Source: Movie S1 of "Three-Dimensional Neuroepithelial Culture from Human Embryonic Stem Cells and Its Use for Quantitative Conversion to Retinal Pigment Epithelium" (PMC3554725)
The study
The authors embed small clumps of human embryonic stem cells (hESCs) in Matrigel, a gel of extracellular matrix proteins, in a neural induction medium (N2B27). They examine how the cells are organised and which cell types they can be turned into, including cells of the retina.

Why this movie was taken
It is part of the basic description of the culture method and covers the first day after embedding. Undifferentiated colonies were lifted with Dispase, scraped off as clumps (given as 50-100 µm across), mixed into Matrigel, gelled at 37°C for 10 min and covered with N2B27. The movie is a single greyscale transmitted-light view with no fluorescent marker, showing one large clump with smaller cells and debris around it. The hESC line is not stated for this movie; most of the work used H9. The printed clock (hours:minutes) runs from 00:00 to 23:59 over 49 frames, so about 30 min per frame. Scale bar 50 µm.

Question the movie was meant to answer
Does the clump change in outline, size or internal organisation during its first day in the gel, and if so, how and when?

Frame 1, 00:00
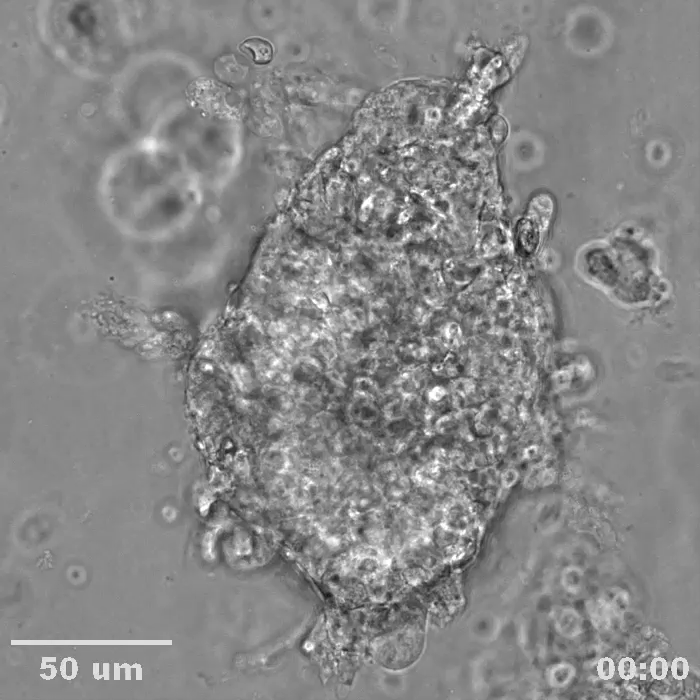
Human embryonic stem cells are epithelial: E-cadherin and junctional complexes join neighbours, an actomyosin belt runs beneath the apical surface, and integrins grip matrix at the base. Dispase cuts mainly the cell-matrix attachments, so this piece of flat colony came away with many cell-cell contacts probably intact, but with torn edges and no matrix beneath it. Matrigel now offers laminin and collagen IV on all sides, a cue that in other epithelia sets the basal side and directs the apical side inward. N2B27 supplies neural induction conditions, although a fate change would not be readable here without markers. The movie tests whether the cells reorganise themselves during this first day.

At the start the clump is a compact but irregular mass, about 115 by 165 µm, larger than the nominal range and probably a folded or crumpled sheet. Its cells show no common orientation and enclose no recognisable lumen; the interior is a jumble of small rounded profiles, though its thickness could hide order deeper down. Parts of the border are already smooth, while ragged tags and rounded, bleb-like bodies project from both ends and the flanks, probably cells damaged by scraping. Loose cells and fragments lie nearby in the gel.

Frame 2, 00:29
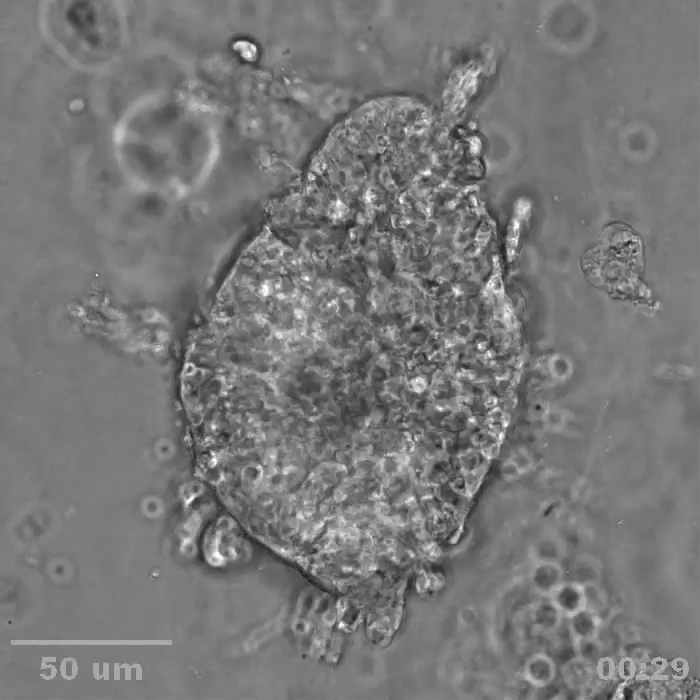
The clump is tightening and smoothing its surface within the first half hour. Its main body has narrowed from about 115 to 107 µm and shortened from about 165 to 156 µm, and the flanks now follow a more continuous, convex line. This is probably compaction: cadherin contacts spread between neighbours while cortical actomyosin pulls exposed surfaces taut, a response too quick to need growth or a fate change. New integrin contacts with the gel could contribute, but nothing here shows them.

Many rounded bodies and tags remain outside this border, and on one flank the border has drawn back from them. That suggests that the damaged cells are poorly coupled to the cohesive mass and are being left out of it.

The surrounding objects have also shifted in focus, so part of the apparent shrinkage and sharper edge may reflect a different optical plane. The interior is still disordered, with no recognisable lumen or consistent cell alignment.

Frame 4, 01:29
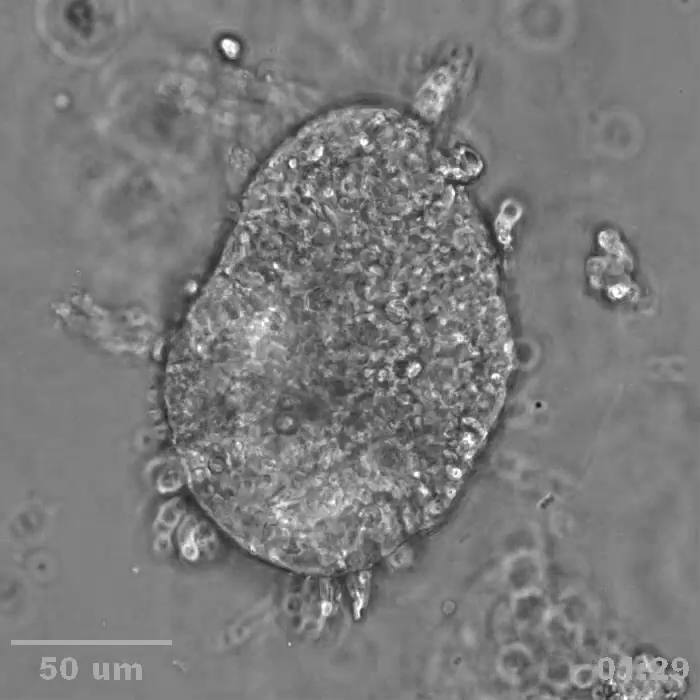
The clump keeps rounding up, now mostly by removing its irregular ends. Its body has shortened from about 156 to 146 µm while its width has held near 107 µm. The narrow end has broadened into a dome, the step on its shoulder has softened, and the opposite end has closed into a smooth curve, leaving pointed tags outside. A cohesive tissue behaves this way when cortical tension and cadherin adhesion minimise exposed surface, so cells are probably being drawn from the projections into the mass. The loss of length without widening fits further compaction, though depth is unseen.

The small isolated cluster nearby fares differently: its fairly smooth outline has broken into bright, rounded lobes. This is probably blebbing or early death, as hESCs that lose neighbours are known to suffer from overactive actomyosin, although focus has also changed.

Inside the clump, cells still show no lasting alignment or lumen, so surface smoothing is preceding any visible internal order.

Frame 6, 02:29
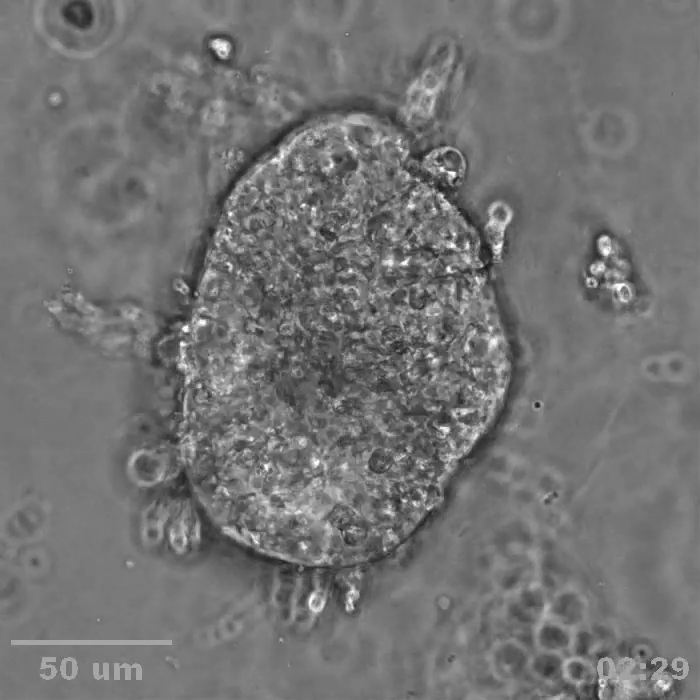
The clump is evening out its curvature, becoming closer to a simple oval. The concave waist on one flank has nearly disappeared: the upper flank has bulged outward while the broad lower flank has pulled in. The body is slightly smaller, about 103 by 141 µm. Cells are probably exchanging neighbours and shifting under cortical tension, so the tissue flows slowly like a viscous drop; this needs no growth. Smoothing is uneven, since the opposite lower flank is still slightly indented.

The retreating flank has opened a gap beside a rounded cell it previously touched, and the tags persist outside. This strengthens the idea that poorly attached cells are excluded, and argues against my suggestion that projections are generally absorbed.

The isolated cluster has broken into more distinct round bodies, which favours cell death over reversible blebbing. In the clump, dark central patches change without forming a stable cavity, and no radial cell alignment is recognisable.

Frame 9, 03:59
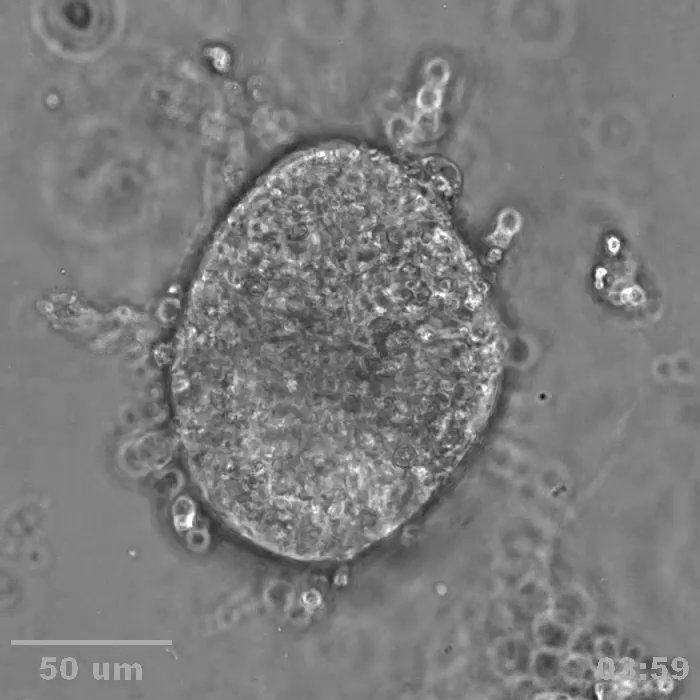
The clump is relaxing further toward a sphere, now by pulling in its long axis. It has shortened from about 141 to 130 µm while its width has stayed near 103 µm. Most of the loss comes from the steady retreat of the narrow dome. The indentation on the lower flank filled first; that side was briefly straight and angular before rounding, as expected if cells rearrange under surface tension and adhesion. The projected area falls by only about 8%, so some tissue may have moved into the unseen depth rather than been compacted or lost.

The tag beyond the retreating dome stays behind as a chain of rounded bodies, supporting exclusion. The swollen, blister-like cell on the shoulder remains in contact, so separation is incomplete. The gap I noted on the opposite flank has partly closed again, making it weak evidence for exclusion.

A thin, smooth rim now follows much of the surface, but cells inside show neither consistent radial alignment nor a persistent lumen.

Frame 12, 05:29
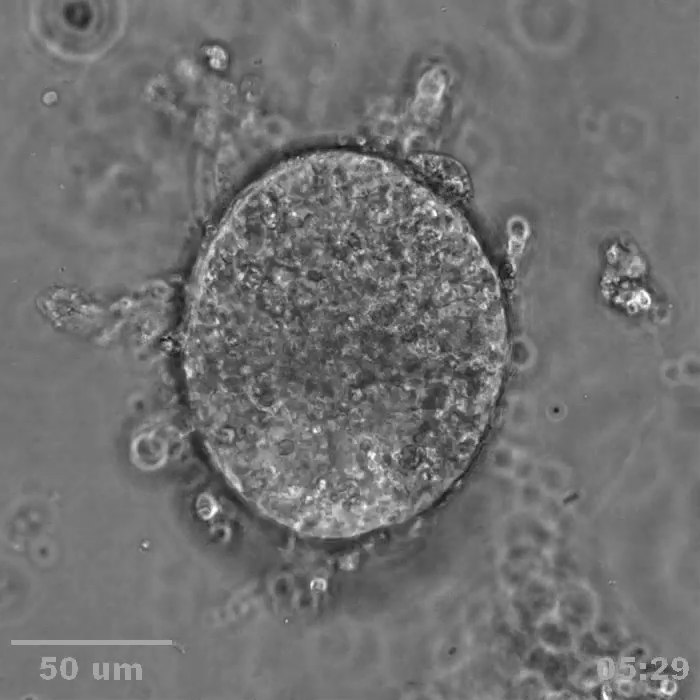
The clump is nearly round and its surface has become uniformly taut, as expected when adhesion and cortical tension keep minimising exposed area. It has shortened from about 130 to 121 µm while its width has stayed near 102 µm. The broad lower end now accounts for most of the retreat, and the last blunt corner on the flank has disappeared. Projected area falls by roughly 5%, which could mean tighter packing, cell loss or tissue moving into depth.

The clump's border now passes cleanly beneath the swollen body on the shoulder, which has enlarged into a granular, dome-shaped lobe outside it. That strengthens exclusion, though the lobe remains in contact. Several rounded bodies beside the lower end have moved inward as the border retreats, so some excluded cells are probably still tethered, or the gel itself is being drawn along.

The rim is smoother and more continuous, but it shows no clear row of aligned cells, and no lumen is recognisable inside.

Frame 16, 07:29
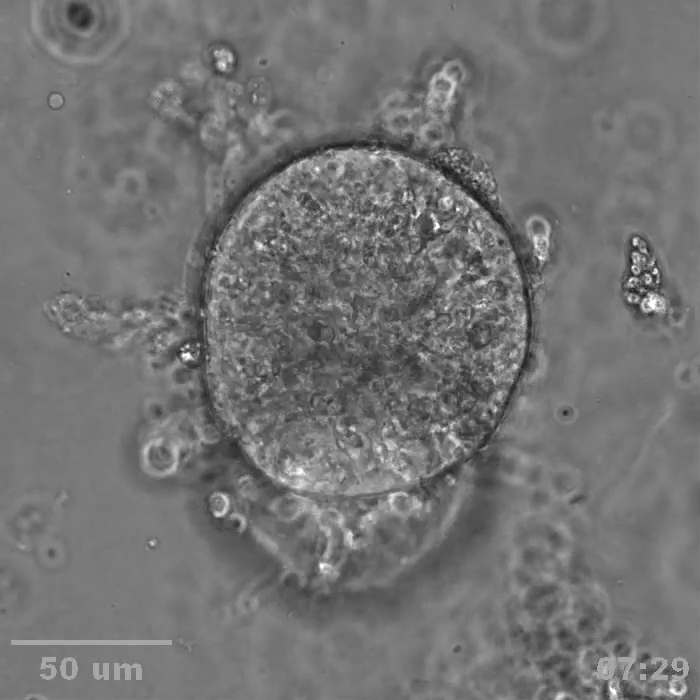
The clump has become almost spherical by withdrawing its lower end. It has shortened from about 120 to 109 µm while staying near 102 µm wide, so its length-to-width ratio falls from 1.19 to 1.07. Retreat is steady, while the opposite pole barely moves, as expected when cortical tension and adhesion remove the last excess curvature.

The withdrawing tissue reveals a cup-shaped space holding rounded bodies, bounded by a thin curved wall. The cup is probably the gel cavity the clump once filled, now holding excluded cells, though a blister shed by damaged cells is possible. Most bodies there move inward much less than the border, which weakens my suggestion that tethers or the gel carry them along.

The shoulder lobe has flattened into a granular cap outside the border. The isolated cluster has condensed into small bright vesicles, strengthening the case for death.

Cells within the clump still show no sustained radial order or lumen; rounding remains ahead of internal organisation.

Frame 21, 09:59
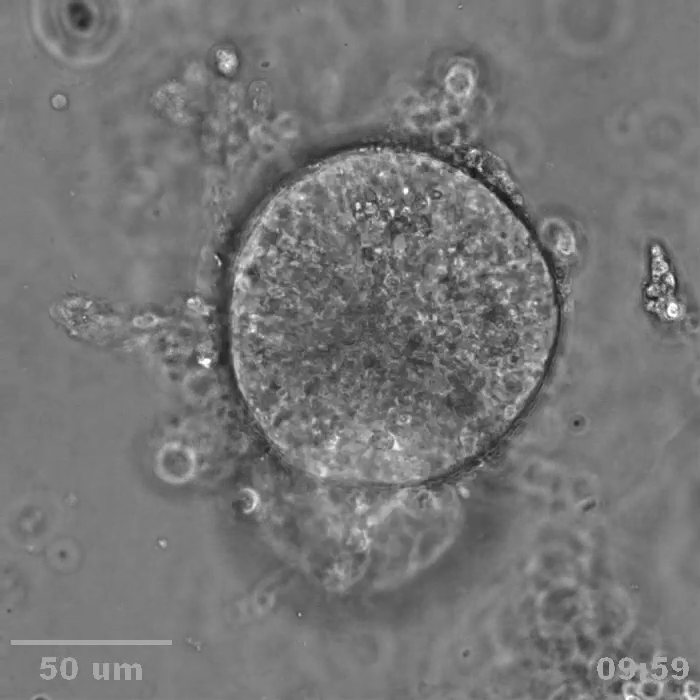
The clump is finishing its rounding, and the order now starting to appear lies inside it. Its length falls only from about 109 to 105 µm with width steady near 102 µm, much slower than before, as expected once surface tension has little excess curvature left to remove.

From the first half hour of this interval, short elongated profiles near the margins increasingly point toward a diffuse dark centre. This is the first radial alignment to last: outer cells may be lengthening along an inward axis, as polarising epithelia do against matrix. It therefore begins near 08:00, while the last rounding is still under way. It is faint, clearest along the flank opposite the shoulder cap, and no lumen is visible. Refractile granules also gather near the upper pole late on, probably a dying cell, in or over the clump.

The shoulder cap spreads thinner along the border, still excluded. The cup's wall shifts only as far as nearby objects in the gel, and a second thin line stands off one flank where the border used to lie. Both favour a gel cavity the clump has vacated, although one of the cup's two lobes bulges beyond the earlier outline, so a blister or tissue at another depth remains possible. The isolated cluster shrinks further, consistent with death.

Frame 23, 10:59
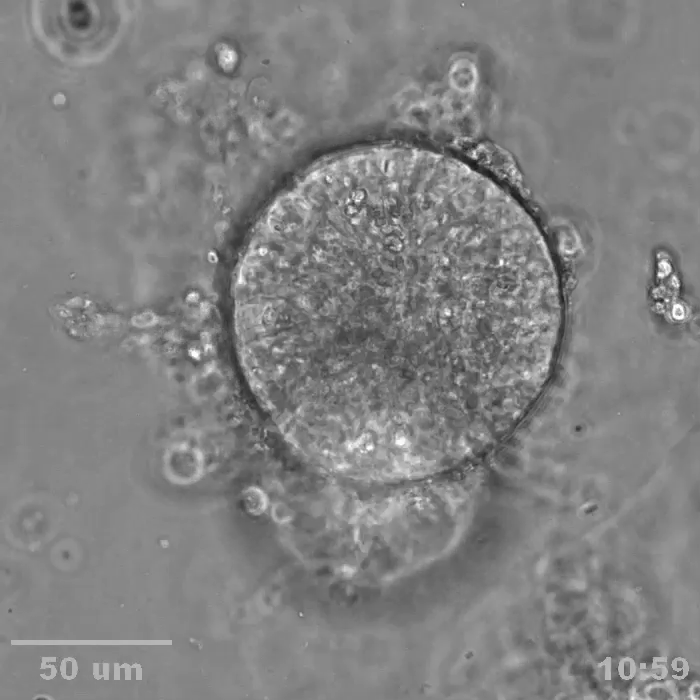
The cells are now building radial order while the outer shape stays put. The clump remains about 102 by 105 µm, so rounding has essentially ended. By the end of the interval, fine elongated profiles run inward from the upper pole and its shoulders, joining those on the flank where they were clearest before. They angle toward the middle from several sides, which strengthens the case for cells lengthening along an inside-outside axis. Matrix contact probably sets the basal side at the gel, with apical surfaces gathering inward, but polarity itself is unlabelled. The lower half is still mostly disordered and no lumen is visible. A slight focal change could sharpen the streaks.

Refractile bodies near the upper pole regroup, some lying deeper, and others brighten near the lower pole. They are probably dying cells or debris; some could be rounded dividing cells, though no division figure is clear.

Outside the lower pole, the cup's two lobes look less distinct, but its outer wall moves only with the surrounding gel, as expected of a cavity left in the matrix.

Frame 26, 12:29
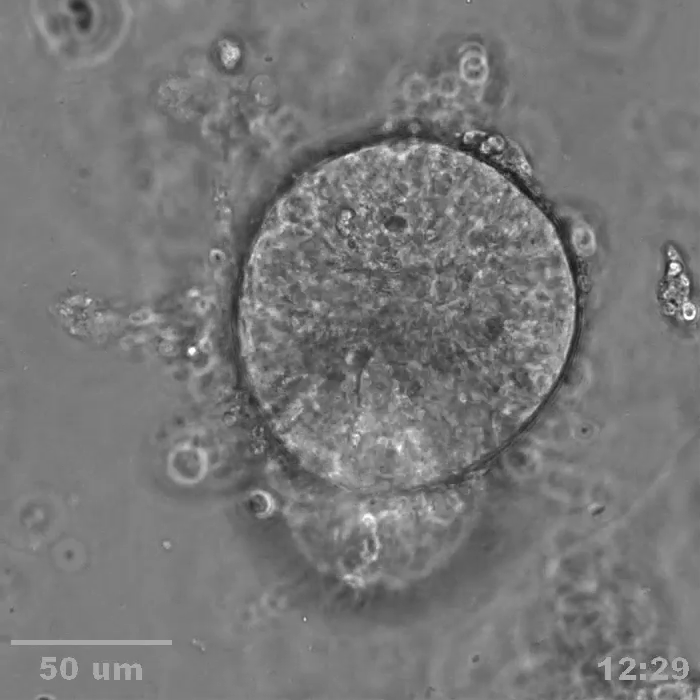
The clump's shrinkage has stopped and may have reversed: it grows steadily from about 102 by 104 µm to 105 by 109 µm, while its outline stays taut. With rounding complete, cell growth and division may now outweigh compaction, although flattening or a slightly different optical plane could also enlarge the outline.

Radial order spreads but remains weak. Elongated profiles reach the flank below the shoulder cap, and midway through the interval they point inward around much of the upper half; by the end those near the upper pole are less distinct. The lower half now shows one compact, dark cell body, set below the centre, with a thin strand running toward the lower pole. This could be a cell keeping a basal process, as in pseudostratified epithelia, but a narrow cleft or overlapping cells would look similar. Other dark bodies appear near refractile granules and could be condensed, dying cells or rounded mitotic ones.

No lumen is recognisable, so any apical centre remains closed or too small to resolve.

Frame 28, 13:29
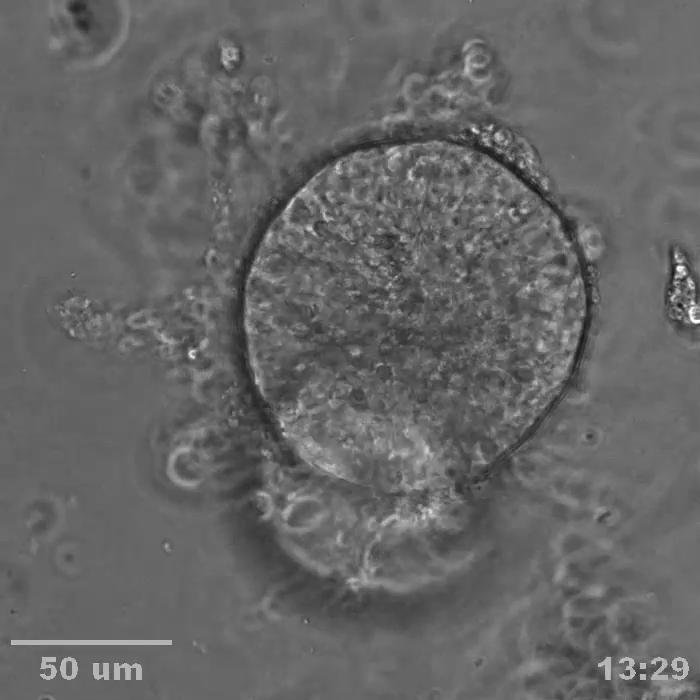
The clump is holding its size while its cells keep the weak radial order they had begun to build. It measures about 106 by 109 µm, so the enlargement I reported has paused, and growth need not be invoked yet. Elongated profiles along the upper flanks still slant inward, most clearly below the shoulder cap. Midway through the interval they also run inward from the upper pole, but these are less distinct by the end. This fits outer cells gradually lengthening away from the matrix, though polarity is unlabelled. The lower half stays disordered and no lumen is recognisable.

The dark cell with the thin strand is gone within 30 minutes, so it was weak evidence for a basal process; a passing cleft or overlap is as likely.

In the cup outside the lower pole, a large rounded vesicle becomes distinct in the last frame. A dying cell could be swelling there, but other rounded bodies nearby change appearance in the same step, so a shift of focal plane may simply reveal it. The adjoining lower flank straightens slightly, perhaps through contact with this material.

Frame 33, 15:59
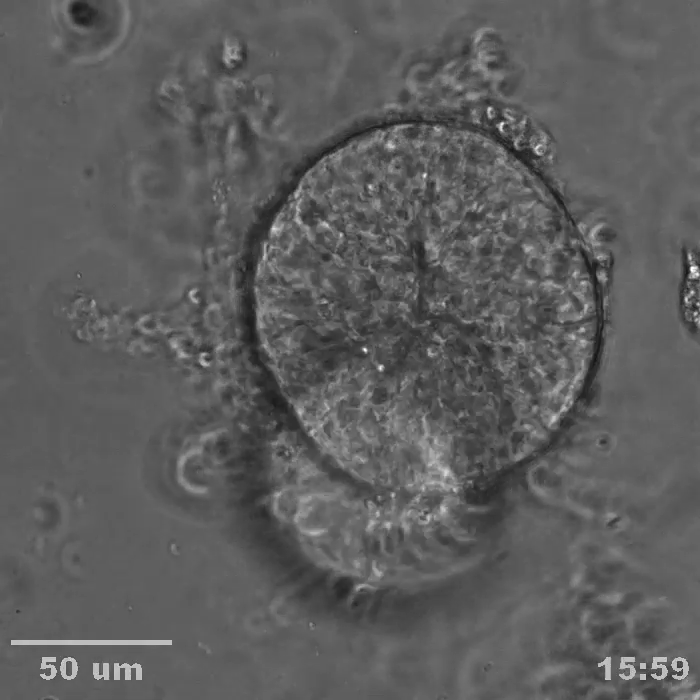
The clump's cells are now meeting along a shared internal seam, the clearest sign so far of an inside-outside organisation. Within the first half hour a dark, narrow line appears obliquely through the middle. It fades briefly, then sharpens with elongated profiles slanting toward it from both flanks. By the end it is shorter and upright in the upper half, with fainter branches spreading from near the centre.

Its persistence argues against a passing cleft. The whole view sharpens abruptly as the seam appears, however, so it may have formed earlier and only now come into the focal plane; its changing angle may partly reflect the same cause. The seam is probably where cell apices meet: a closed or slit-like lumen before fluid opens it, as in other epithelial cysts. Without apical markers, a plain cleft between two cell masses remains possible. The lower half is less ordered.

The clump lengthens from about 109 to 115 µm, mainly by gradual advance of its upper pole, with width near 107 µm. Growth now looks likelier than at 13:29, though cell elongation or flattening could contribute.

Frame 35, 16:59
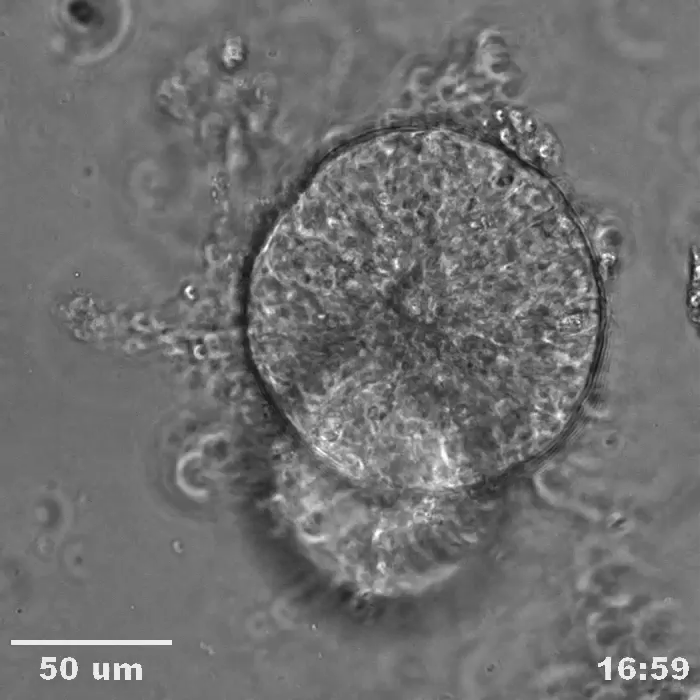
The cells keep their inner seam and arrange more evenly around it, so it now looks like the centre of a simple cyst. At 16:29 the seam is dark and bent, running from the upper half into the centre. By 16:59 it is a short hook around a few granules, with elongated profiles converging on it, most clearly from the right flank. The seam may be shortening as apices gather at one point, or a slight focal change may be showing less of it. No open lumen is visible.

The clump changes from about 107 by 115 to 109 by 113 µm: the upper pole retreats while the flanks widen slightly. Area is nearly constant, so this hour shows re-rounding under surface tension, and does not add to the case for growth.

A curved boundary crosses the lower end, roughly continuing the outline of the cup outside it. A rounded body, either the cup's contents or a piece of tissue at another depth, therefore probably overlaps the clump, and my "disordered lower half" may be partly superposition.

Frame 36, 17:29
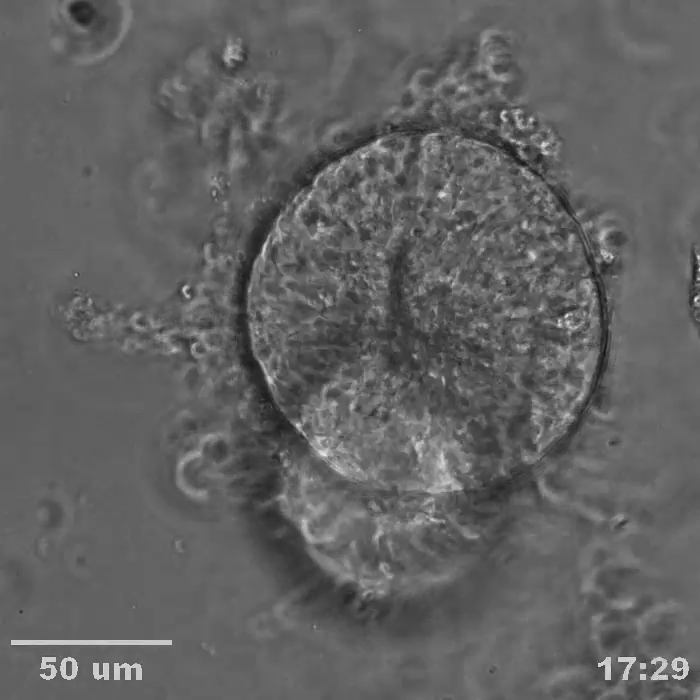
The cells still face one another across an internal seam, which is now longer and cleaner than half an hour ago. The short hook has become a smooth, dark, upright band about 4-6 µm wide, running some 25-30 µm through the upper half into a diffuse dark centre. Elongated profiles approach it nearly at right angles from the left flank and converge on the centre from the right. That is the arrangement expected if two facing layers of lengthened cells meet at their apices, with a closed or slit-like lumen between them. No clear fluid space is visible, and a plain cleft still cannot be excluded.

My suggestion that the seam was shortening as apices gathered at one point now looks wrong; the hook was more likely a partial view, since focus has shifted slightly again.

The clump stays about 111 by 113 µm, so this sharpening needs no change in outer shape. The overlapping body still obscures the lower end, leaving the order there unreadable.

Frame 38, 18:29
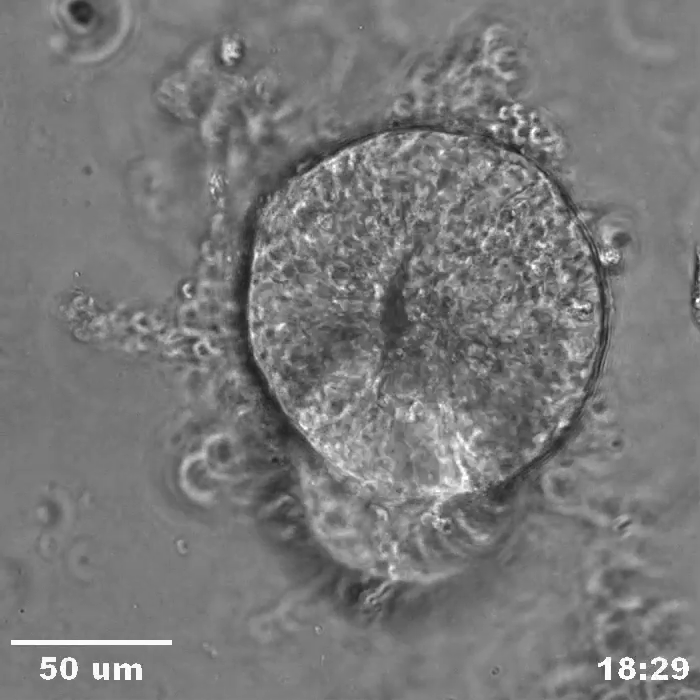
The cells' internal seam is possibly beginning to open into a lumen. It blurs at 17:59, then returns by 18:29 as a dark, more uniform wedge in the same place, about 6-8 µm across near the clump's centre and tapering over some 30 µm toward the upper pole; the earlier band was 4-6 µm wide. Facing apices would separate like this if cells pumped ions and water or delivered membrane between them, as in other epithelial cysts. The gain in width is small and rests on one frame: the focus has shifted, and an oblique cleft could look wider. The surrounding cells look more granular, with less distinct radial profiles.

The clump stays near 110 by 115 µm, but its upper flank opposite the shoulder cap becomes angular in the last half hour, perhaps from locally uneven tension or a pull from attached matrix. Part of the cup's wall below draws in by a few micrometres, while the curved folds inside it, already visible for several hours, persist. Matrix wrinkled by the moving clump could look like this, though focus may contribute.

